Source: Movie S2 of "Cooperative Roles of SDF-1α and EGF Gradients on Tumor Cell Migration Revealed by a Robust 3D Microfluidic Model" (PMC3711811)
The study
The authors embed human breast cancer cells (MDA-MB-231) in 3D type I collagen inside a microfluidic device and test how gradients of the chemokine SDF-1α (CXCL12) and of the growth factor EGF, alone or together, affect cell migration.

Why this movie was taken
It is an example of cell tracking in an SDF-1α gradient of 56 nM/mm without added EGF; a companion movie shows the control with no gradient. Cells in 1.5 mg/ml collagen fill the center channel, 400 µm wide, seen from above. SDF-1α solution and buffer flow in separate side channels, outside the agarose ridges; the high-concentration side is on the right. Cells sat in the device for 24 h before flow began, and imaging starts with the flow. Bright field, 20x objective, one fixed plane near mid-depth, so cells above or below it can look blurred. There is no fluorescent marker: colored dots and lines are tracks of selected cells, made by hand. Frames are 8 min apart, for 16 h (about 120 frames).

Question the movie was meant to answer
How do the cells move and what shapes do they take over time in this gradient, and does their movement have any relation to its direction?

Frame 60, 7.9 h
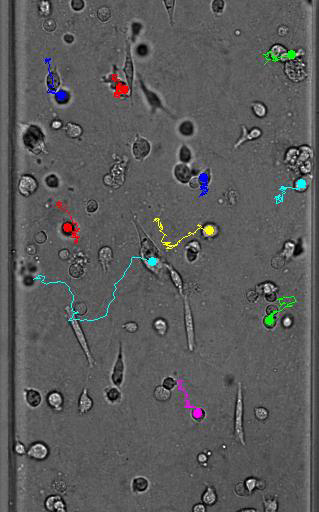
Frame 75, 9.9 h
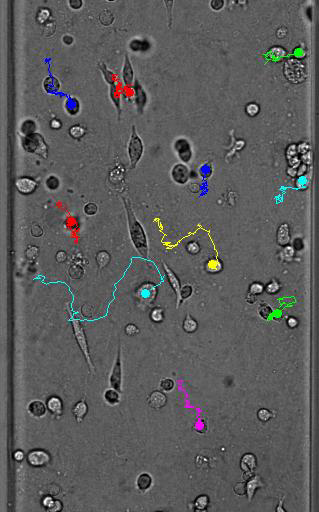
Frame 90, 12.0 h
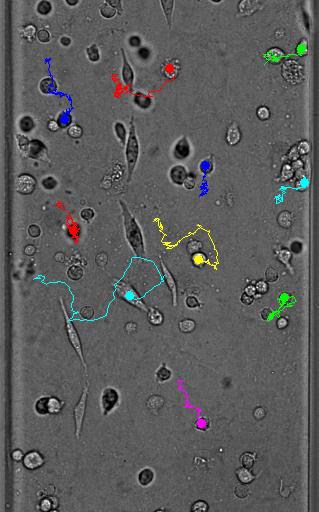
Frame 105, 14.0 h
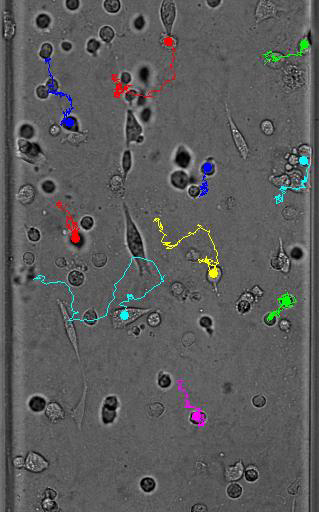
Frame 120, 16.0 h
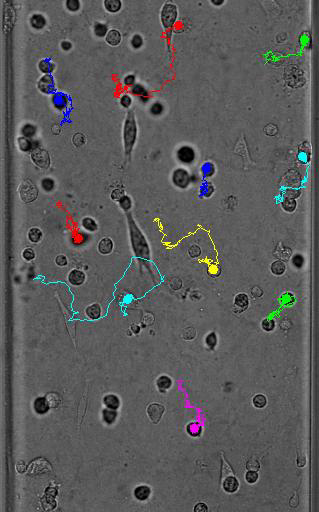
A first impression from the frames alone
A small cell travels along the line of two spindles, and the upper spindle withdraws and later rebuilds its lower process around the passage. Seen: a small teardrop cell appears beside the top of the upper spindle by 10.9 to 11.4 h, touches it by 12.8 h, hooks past its lower half by 13.2 h and ends at the tip of the lower spindle at 16.0 h. During passage the upper spindle's lower process is gone and its lower end is broad and lobed (13.2 to 14.1 h); a lower process is back by 15.1 h. Inference: the cells may share one fiber bundle or matrix track, and contact may locally collapse protrusion before the small cell slips by. In 1D confinement elsewhere, meeting cells can reverse or slide past each other. Cell identity during the overlap at 12.8 to 13.7 h is uncertain.

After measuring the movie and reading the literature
One cancer cell slips past another in collagen
In one encounter, a small breast cancer cell stalled for about an hour beside a spindle-shaped neighbour and moved on along the same line once the neighbour suddenly pulled in its lower arm; whether touch caused the withdrawal could not be tested, since cells with no visible contact sometimes collapse as suddenly.

First, what could not be tested. The claim that contact collapses the spindle needs collapse rates with and without contact, and knowledge of depth and fibers. The detectors merge touching cells and missed this event, and fibers and depth were not imaged. The cause is therefore open, and everything below rests on one encounter.

The passage itself is real. A small teardrop-shaped cell appears at frame 82, when an elongated cell breaks from its neighbour and rounds up. It moves down a line parallel to the channel axis at about 0.46 um/min, slows to about 0.12 um/min while beside the upper half of a spindle-shaped cell (frames 90-97), continues at about 0.38 um/min, and ends against the lower spindle's tip. Its track has no jump through the overlap.

The spindle's change is sharper than first described. Between frames 97 and 98 its lower tip withdraws about 43 um and its lower half becomes a lobe. Image correlation there falls to 0.37, after 17 intervals at 0.82 or above, with no splice. A short process is back by about 14 h, but the cell has moved up by about 29 um and the process is not fully rebuilt.

Evidence on cause points both ways. For contact: the timing, the side and the upward shift resemble contact inhibition of locomotion on lines (PMC3773336). Collapse in isolated-looking elongated cells is uncommon: 3 accepted of 664 screened cell-intervals, roughly 4% over eight intervals. That measurement goes against my earlier preference for coincidence, although the screen is incomplete and this event was chosen for being striking. Against contact: two cells with no visible contact, one in each movie, collapse as quickly (S2 62-63; control 20-21 at (58,175)). Two further control examples may touch a neighbour's process. Apposition lasted about an hour before collapse, and in the control one passed cell did not collapse. The paper reports a general change to rounded shapes under flow.

A shared path is plausible: another cell used this column in the opposite direction earlier. A collagen track is an inference.

The source paper does not discuss encounters in the text read or in Figs 1-3. Walk-past is a known outcome, cited for this cell line on stripes (PMC5161303; original not openable). What remains is one clear example in 3D collagen, with an attractive but untested cause.

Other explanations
1. Spontaneous rear release or the general spindle-to-round change (about 0.45). For: fast collapse without visible contact, 1 clear cell in S2 and 1 in control; the paper reports aspect ratio below 3 rising from about 50% to 80% of motile cells after 8 h of flow. Against: screened rate only about 0.5% per interval (3 of 664); coincidence with the end of the stall.

2. Contact inhibition of locomotion (about 0.40). For: slow-down, collapse on the side the passer was heading to, upward shift, lower tip growing from frame 62 to 91-96 with no large retraction in the frames sampled. Against: about 1 h delay; fast collapses without visible contact; the small cell does not reverse; 1 passed control cell kept its process; n = 1.

3. Mechanical dislodging by the small cell's tip (about 0.1). For: a thin process from the small cell lies where the spindle's process had been at frames 98-99. Against: adhesion and depth not resolved.

4. Different depths, overlap only in projection (about 0.05). For: one bright-field plane; the small cell is darker with a brighter halo. Against: stall and release coincide with the spindle's shape change.

5. Identity swap or splice (below 0.05): small track steps; whole-field residual at 97-98 (5.84) not higher than its neighbours.

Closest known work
NEAREST OPENED: PMC3773336 (passages): neural crest cells on 1D lines repel, adhere or walk past; contact brings deceleration, collapse of the protrusion at the contact, repolarization, then acceleration. Same: slow-down, collapse, upward shift of one cell, passage as an outcome. Different: 2D lines and neural crest; here the small cell keeps its direction, in 3D collagen, and collapse is delayed by about 1 h. What is left as new is only one example in 3D collagen.

PMC5161303 (passages): model of reversal, sticking, walk-past and chaining; states that walk-past rates were measured in MDA-MB-231 on stripes (its ref. 22, PMC4850354, which I could not open; second-hand).

PMC4391292: not openable. PMC8956187: abstract opening read, keyword search empty; single cells make their own guidance cues by remodelling fibers. PMC6853323: abstract read, nothing useful on retraction found.

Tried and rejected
- Length-drop detector: missed the target, false hits. Not used.
- Correlation detector: its segmentation missed the target; used only to find examples. The correlation itself, placed by hand, finds the target (0.37).
- Isolated-cell screen: finds the S2 62-63, control 20-21 (432,43) and control 39-40 collapses, but misses control (58,175), and most other low scores are touching pairs, blebbing cells, track ink or edge artefacts. Of 6 (S2) and 11 (control) intervals below 0.5, I accept 1 and 2. No matching rate for touching cells exists.
- Control 79-80: a large spindle collapses shortly after a round cell at its tip moves off; counts neither way.
- S2 13-14: bright spindle collapses with neighbours nearby; ambiguous.
- Tip position from a kymograph: contaminated by debris; read by eye instead.
- My first version called two control cells at 20-21 untouched; only (58,175) is clear.

